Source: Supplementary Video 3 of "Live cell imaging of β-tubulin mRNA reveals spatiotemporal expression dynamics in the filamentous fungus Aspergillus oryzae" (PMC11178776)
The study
The authors use fluorescent tags to film microtubules, nuclei and the mRNA for β-tubulin in living hyphae of the yellow Koji mold A. oryzae, whose cells contain many nuclei, and ask when and where tubulin mRNA is found.

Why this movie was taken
It is part of the basic description of microtubules in this fungus, before the mRNA work. It is one of three matching movies, of the basal, middle and apical regions of hyphal cells; this one is the apical region. No drug treatment is mentioned for it. Green is EGFP fused to the α-tubulin AtuA, which marks microtubules; magenta is mCherry with a nuclear localization signal, which marks nuclei. Single panel, widefield fluorescence with computational clearing, hyphae grown at 30 °C for 20 h. Images were taken every 2 s; the printed clock runs from 00:00 to 00:28 (28 s), and many movie frames are repeats. Scale bar 3 µm.

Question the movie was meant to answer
How do microtubules in the apical region of a hypha behave over about half a minute, and do their shape, position or length change?

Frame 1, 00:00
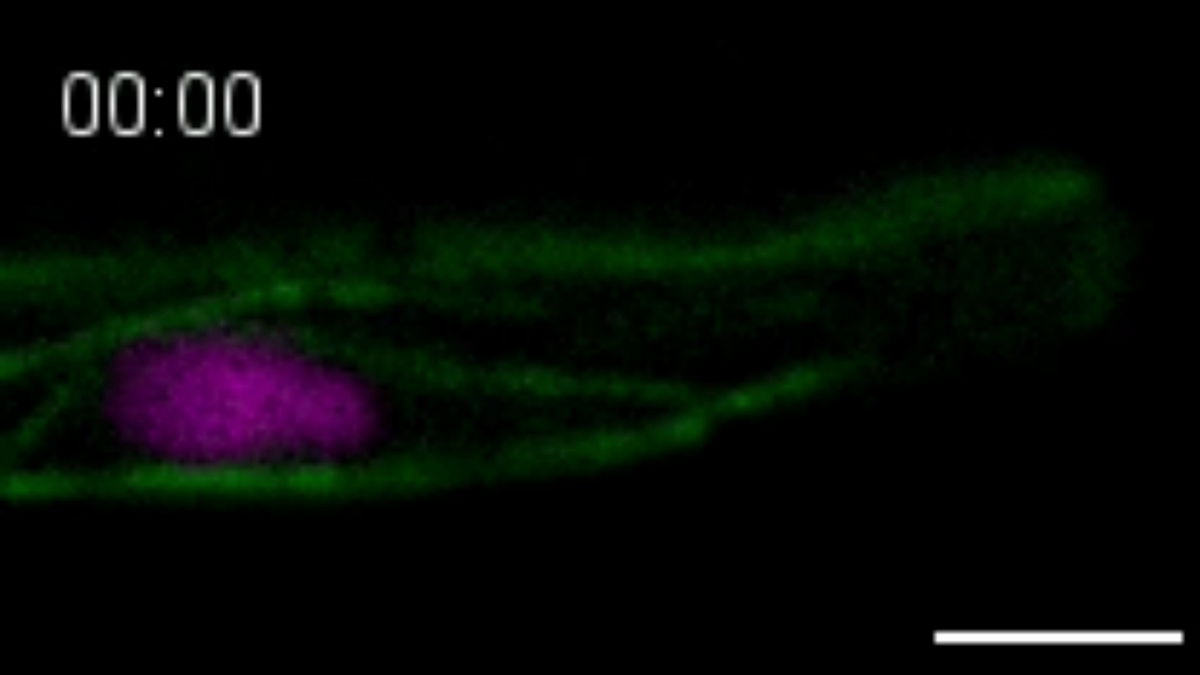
This is the growing end of a multinucleate *A. oryzae* hypha, where microtubules serve as long-distance tracks. In related filamentous fungi, most apical microtubules point their plus ends toward the tip. Kinesins and dynein use them to carry vesicles, endosomes and nuclei, while the plus ends alternate between growth and shrinkage. Because EGFP-AtuA is built into the polymer, the movie can test whether these tracks lengthen, shorten, bend or shift over 28 s.

The hypha now appears to be in interphase: long cytoplasmic microtubules run roughly along its axis, mCherry-NLS is confined to the nucleus, and no spindle is visible. Microtubules pass on both sides of the nucleus, which lies about 9 µm behind the apex. Ahead of it, two of them converge or cross near one flank, and a broader, fainter track along the other flank reaches almost to the tip. The thicker tracks may be bundles, which widefield imaging cannot resolve. The weak haze in the apical dome could be free tubulin or out-of-focus polymer. The nucleus narrows toward the tip, perhaps from pulling or squeezing by the cytoskeleton, although an overlapping second nucleus would look similar. One frame cannot show which microtubule ends are growing.

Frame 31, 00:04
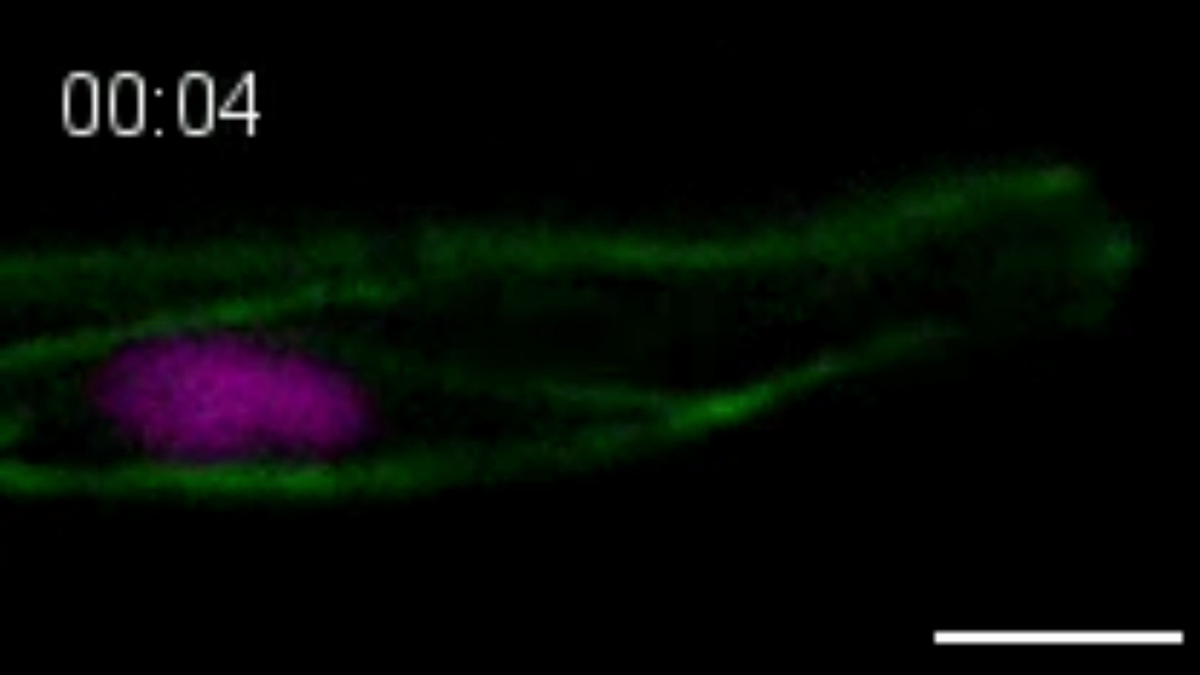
The microtubule array is already being remodelled while its main tracks stay in place. The leading end of the flank microtubule beyond the crossing moves about 1.1 µm toward the apex in 4 s, but unevenly: roughly 0.9 µm by 00:02 and only about 0.2 µm more by 00:04. The first step, near 27 µm/min, is several times the mean speed of EB1-marked growing ends in *Aspergillus nidulans*, 7.3 µm/min (PMC3967960). Part of it was therefore probably existing polymer tilting into focus or sliding forward. The second step, about 6 µm/min, suits tubulin addition at the plus end. The crossing brightens along about 1 µm, probably because the two tracks now overlap more.

Behind the nucleus, the oblique microtubule persists to 00:02, then is largely lost by 00:04, leaving only a short remnant. Rapid depolymerization after catastrophe could do this, as could movement out of focus. A bright AtuA spot also appears at the apex by 00:04, possibly a microtubule end reaching the cortex.

The nucleus shifts only about 0.1 µm rearward. It becomes slightly slimmer and relatively longer while its front stays narrow, consistent with changing cytoskeletal force or slight rotation.

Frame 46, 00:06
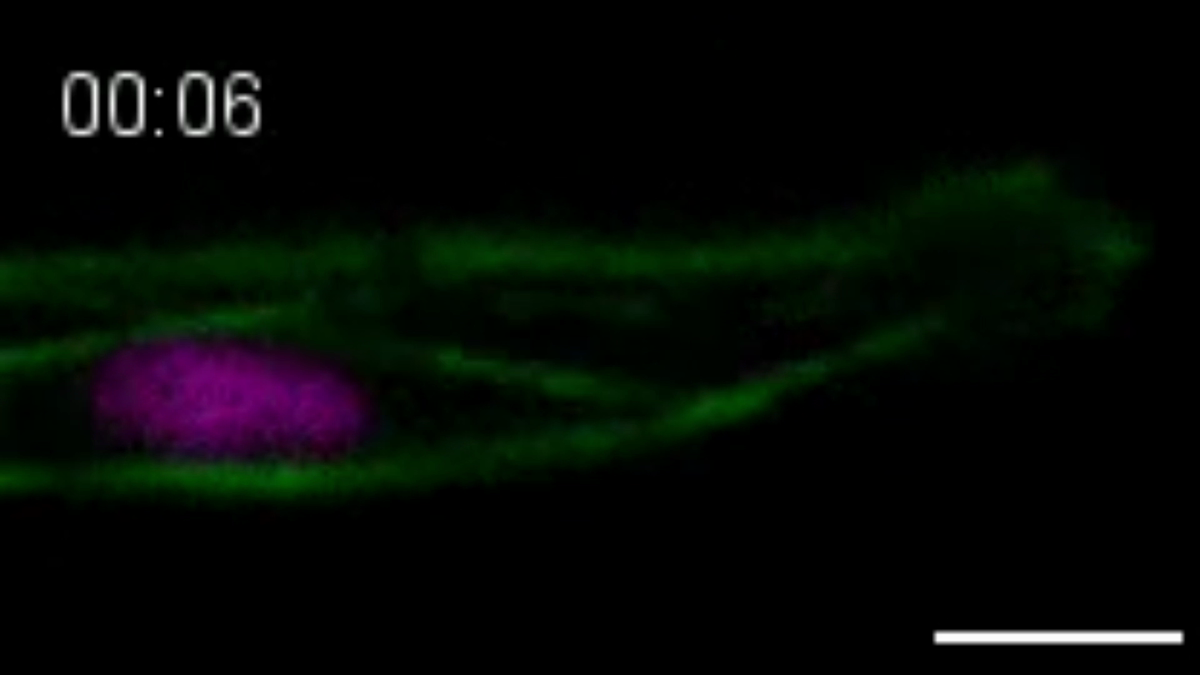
The opposite flank track is losing its clear run through the apical dome, while the other main tracks persist. It was traceable almost to the tip at 00:04. Now about 1 µm of its middle in the dome falls to roughly 60% of its earlier brightness, while a patch near its former end is still visible. Polymer shrinking from its tip should lose the end first, so this track more probably tilts out of focus there, although shortening of one microtubule within a bundle is possible.

The microtubule skirting the nucleus also loses about 1 µm from its tipward end in 2 s. Depolymerization at roughly 30 µm/min could do this, but a faint trace now leads from its end toward the inner microtubule, so bending or a change in depth is at least as likely. The last remnant behind the nucleus is nearly gone.

Ahead of the nucleus, the inner microtubule running to the crossing becomes sharper and visible further back. Over 1 µm of new length in 2 s is too fast for typical fungal polymerization, and a faint trace already lay there, so it probably shifted into focus.

The flank microtubule's leading end makes no clear further advance, consistent with a pause. The apical AtuA spot persists, and the nucleus barely moves.

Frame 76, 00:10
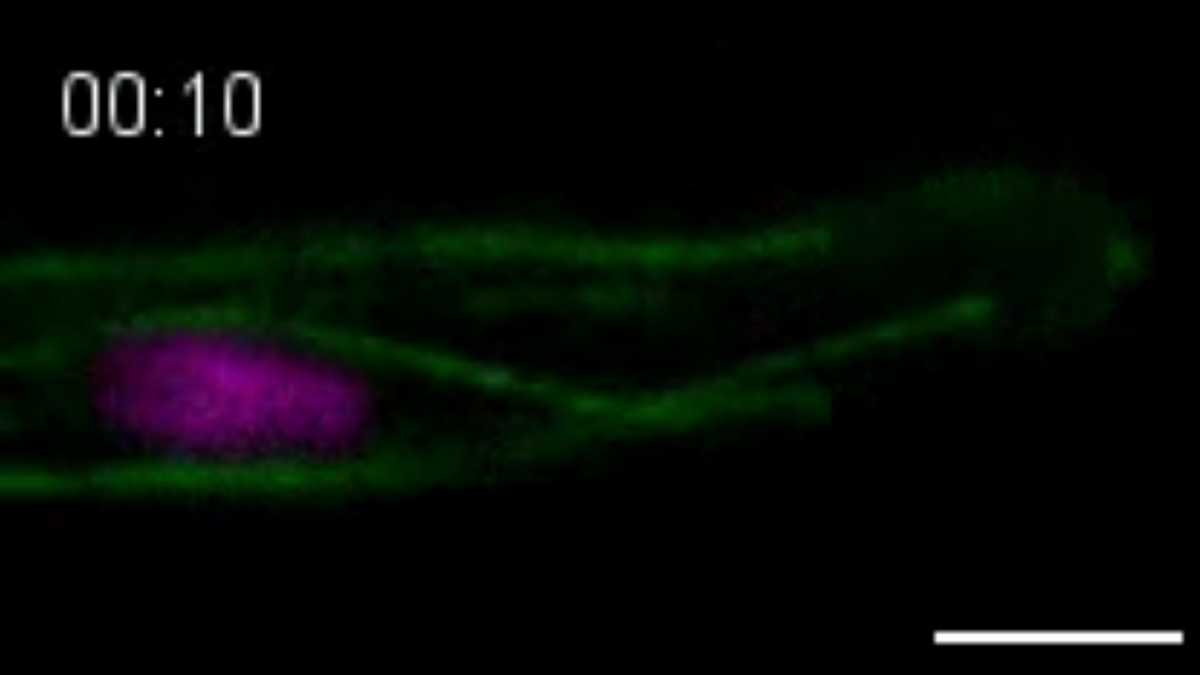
Microtubule ends keep advancing in the apical region while the long tracks shift sideways and change which parts run together. The flank microtubule resumes its approach to the apex, gaining about 0.6 µm in 4 s (roughly 9 µm/min). Its clear end again fits plus-end polymerization after a brief pause, although its previously faint end makes the rate uncertain.

At the crossing, the bright overlap opens into a fork, and a second, shorter end extends about 0.5 µm along the flank between 00:08 and 00:10. A microtubule formerly hidden in the overlap probably grew or slid out. Which rear track feeds which branch is unresolved, so this is not evidence of branching nucleation.

The opposite flank track keeps disappearing from the dome: its bright part now ends about 3 µm behind the point it reached at 00:04. That averages roughly 30 µm/min and could be depolymerization, but a faint arc along the dome's edge leaves tilt out of focus open. Its abrupt end at 00:10 is partly a compression edge.

The inner microtubule now appears continuous with the track skirting the nucleus, so that track's retreat at 00:06 was more likely bending or a dip out of focus than shrinkage. The apical AtuA spot persists, and the nucleus barely moves.

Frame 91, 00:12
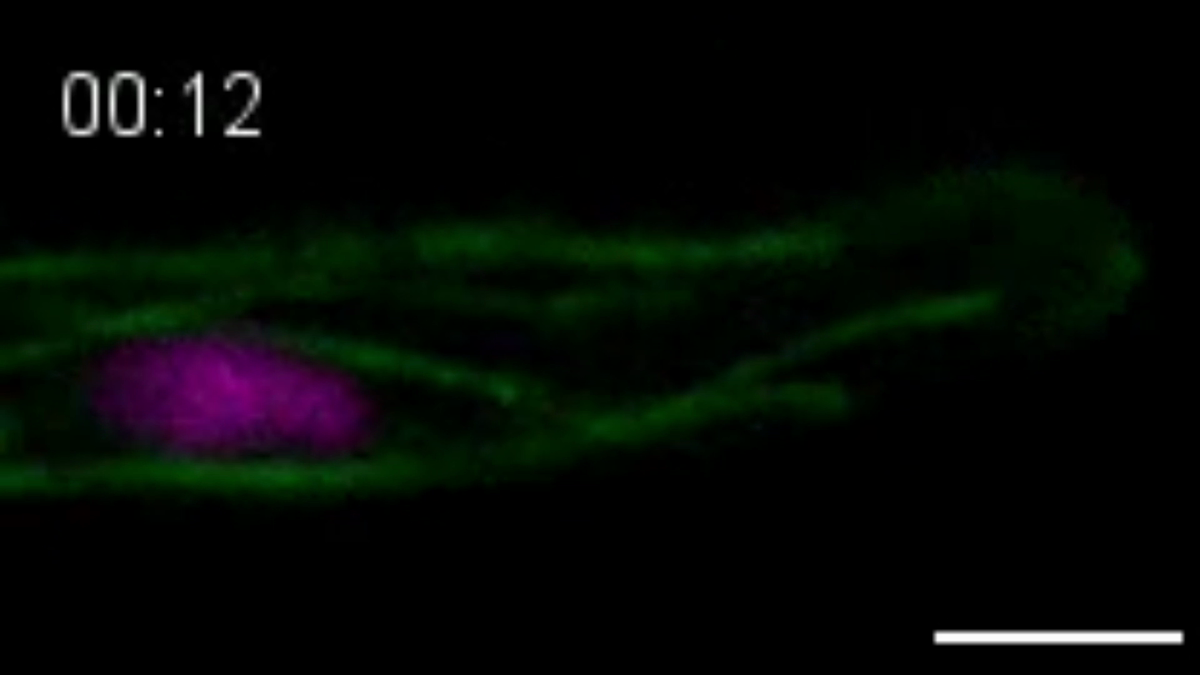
The long microtubules stay in place while one link in the array comes apart, showing that the crossing was an overlap of separate polymers and not a fixed junction. The inner microtubule's bright portion now stops about 1 µm short of the crossing, with only a faint trace beyond. That loss in 2 s (roughly 30 µm/min) would fit depolymerization after catastrophe, but the remaining trace makes tilting out of focus just as plausible. The track along the nucleus's other flank now runs more clearly into the fork, so it probably supplies at least one branch.

The microtubule skirting the nucleus, faint behind it at 00:10, sharpens again and points past the nucleus toward the opposite flank track, as it did at the start. Its continuity with the inner microtubule at 00:10 was therefore probably overlap.

The shorter branch advances about 0.2 µm, consistent with slow growth, while the longer one bows slightly and its end hardly moves, perhaps pausing. The apical AtuA spot weakens; the nucleus stays put.

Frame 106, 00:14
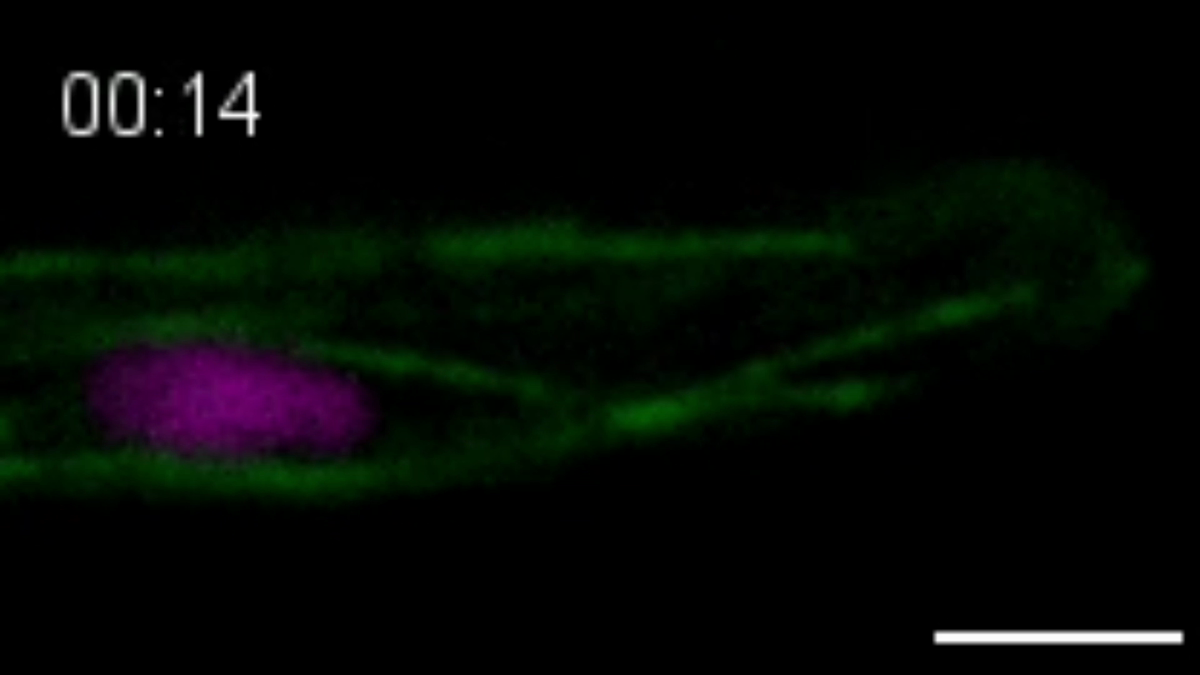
Two microtubule ends now advance toward the tip together, which supports ongoing polymerization in the apical region. The longer branch of the fork gains about 0.45 µm in 2 s (roughly 14 µm/min), so its stall at 00:12 fits a brief pause and not a switch to shrinkage. The shorter branch also extends, but its end tapers into a faint trace, so its rate is uncertain. The longer branch now lies within about 1.5 µm of the apical cortex, where the AtuA spot stands out slightly more from the haze, about 0.15 µm from its previous position; its weakening at 00:12 was therefore not the start of its loss.

The fork's base brightens while the flank track feeding it dims, probably because overlapping polymers shift in depth. The inner microtubule regains about 0.3 µm of visible length, so its sudden shortening at 00:12 was more likely tilt than sustained depolymerization. Beside the nucleus, the skirting microtubule becomes diffuse, perhaps dipping out of focus. The nucleus itself stays put.

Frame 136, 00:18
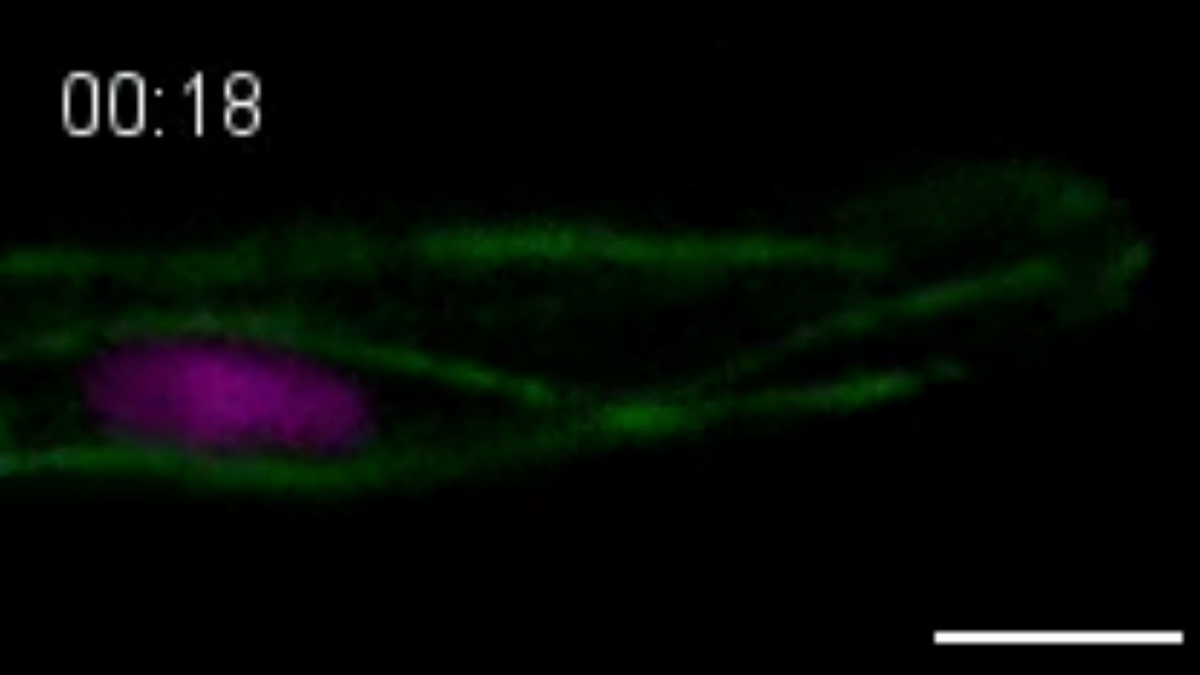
Three microtubule ends now move tipward at different rates, as expected if each polymer grows independently. The shorter branch gains about 0.6 µm in 4 s (roughly 9 µm/min). Its faint leading end moves first and its brighter part then follows, probably because one microtubule runs ahead of one or more bundled with it. The opposite flank track advances about 0.5 µm, mostly by 00:16, so its earlier retreat was not lasting.

The longer branch swings toward the hyphal axis and extends slightly by 00:16, then stalls about 1 µm short of the apical cortex. A pause near the tip is plausible, but tilt could hide further growth.

The fork opens further back, with the longer branch traceable almost to the crossing, strengthening the case for separate overlapping polymers. The inner microtubule may feed the shorter branch and the flank track the longer one.

The apical AtuA spot spreads along the cortex, perhaps reflecting microtubule ends there. The nucleus moves only about 0.1 µm.

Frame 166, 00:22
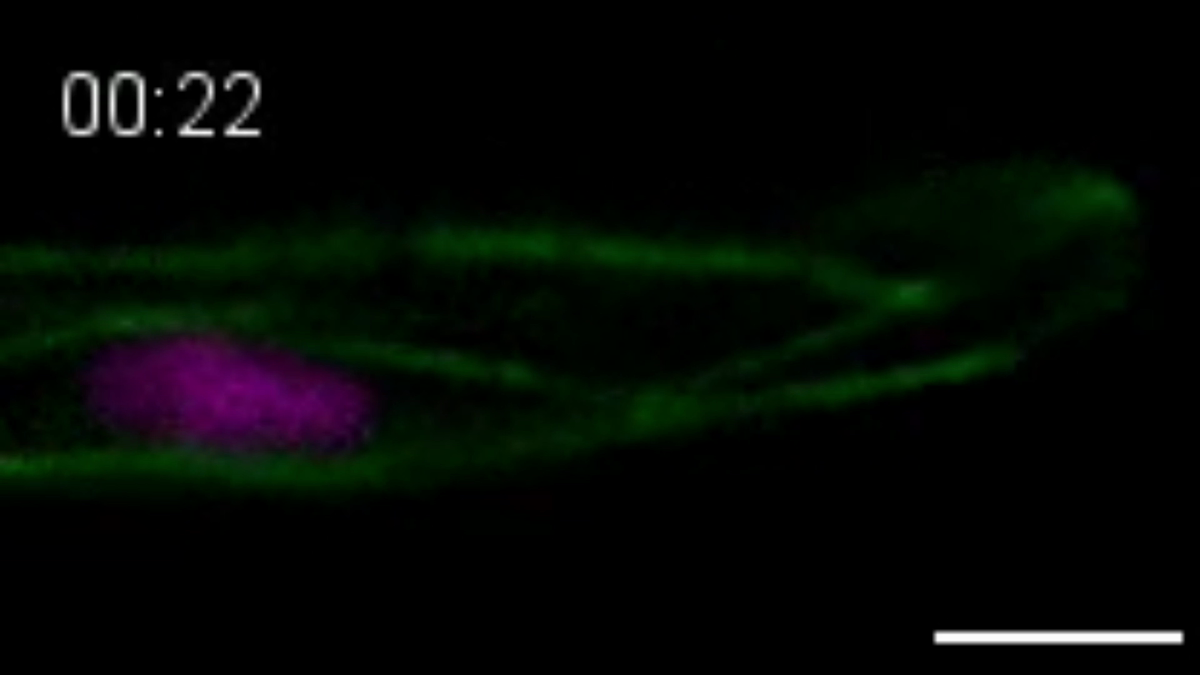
The longer branch reaches the apical cortex and then abruptly loses its visible apical part, which could be catastrophe or a dip out of focus. At 00:20 it curves off-axis and becomes continuous with AtuA signal at the apical cortex, so its stall at 00:18 was not its limit. By 00:22 the clear part ends at least 1.5 µm further back, while the part nearer the crossing keeps its brightness. Rapid shrinkage (45 µm/min or more) after cortical contact would leave that pattern, and microtubules in wild-type *A. nidulans* grow to the tip, undergo catastrophe and retract (PMC3967960). However, AtuA remains and brightens at the cortex where the branch had pointed, which suits an end still held there while the middle leaves focus.

The opposite flank track bends inward and extends about 0.5 µm, meeting the visible end of the longer branch at a bright spot. This could be crossing or bundling.

The shorter branch keeps growing, gaining about 0.5 µm by 00:20 and then 0.2 µm, so its neighbour's loss is not a general collapse. The original apical spot fades, while the nucleus stays put.

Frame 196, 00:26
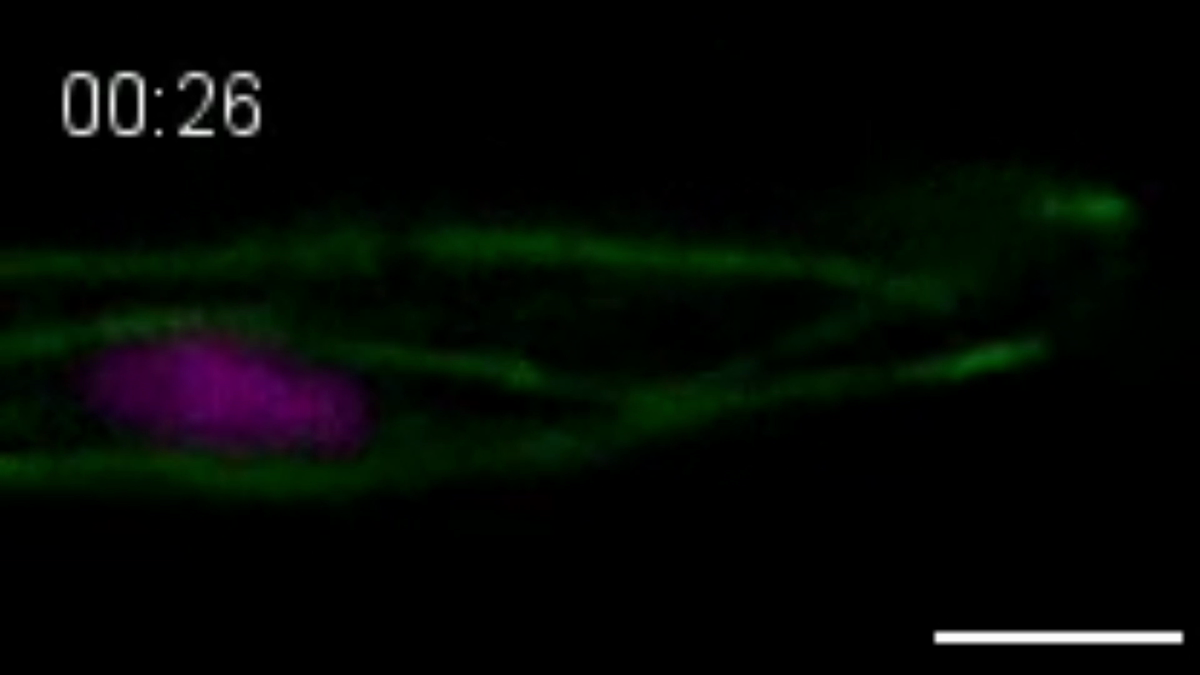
The longer branch now looks more like a microtubule tilting through focus than one shrinking from its end, which weakens the case for catastrophe at 00:22. By 00:24 it dims ahead of the crossing too, with the stretch nearest the crossing falling to little more than half its brightness, and at 00:26 a faint trace still nearly reaches the opposite flank track. Depolymerization should instead leave the remaining polymer bright. At the apex, diffuse AtuA signal sharpens by 00:26 into a rod about 1 µm long, aligned roughly with the hyphal axis. This is probably the end of a microtubule at the cortex, perhaps of that same branch, although a different microtubule or a short fragment would look alike.

The bright meeting point disappears by 00:24, favouring brief crossing over stable bundling. The shorter branch stalls until 00:24, then gains about 0.4 µm in 2 s (roughly 12 µm/min), consistent with a pause and renewed growth. Its end brightens, perhaps by coming into focus. The nucleus stays within about 0.1 µm.

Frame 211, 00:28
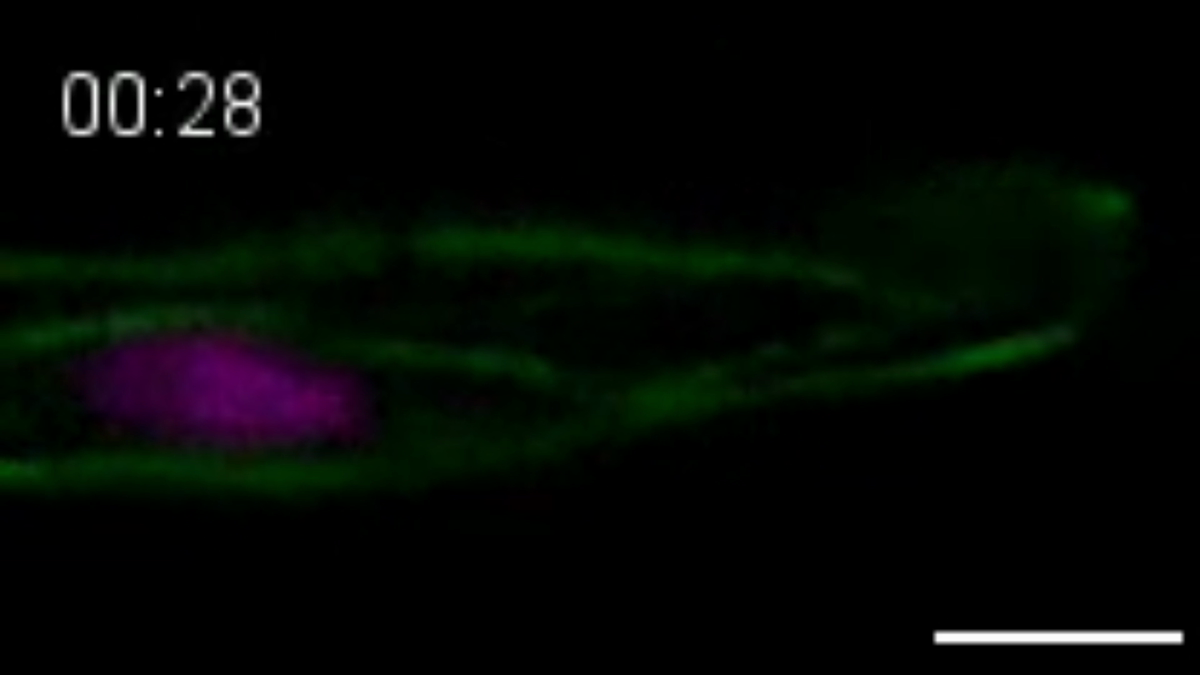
The shorter branch keeps polymerizing toward the apex. Its bright end gains about 0.3 µm in 2 s (roughly 10 µm/min), matching the previous step, so the advance at 00:26 was probably real growth and not only a shift into focus. It now nears the apical cortex with no visible sign of catastrophe.

The longer branch's faint trace breaks up and lies closer to the shorter branch, consistent with a microtubule swinging sideways and through focus. The opposite flank track dims over its last 1 µm but leaves a faint trace, again favouring tilt over shrinkage. The apical rod loses its rear half while AtuA stays at the cortex; tilt or shortening could explain this, so its link to the longer branch remains unproven.

Over 28 s, then, the microtubules change length, bend and shift sideways, while the main tracks persist and the nucleus hardly moves. Growth with pauses is well supported; rapid shrinkage is not clearly demonstrated.

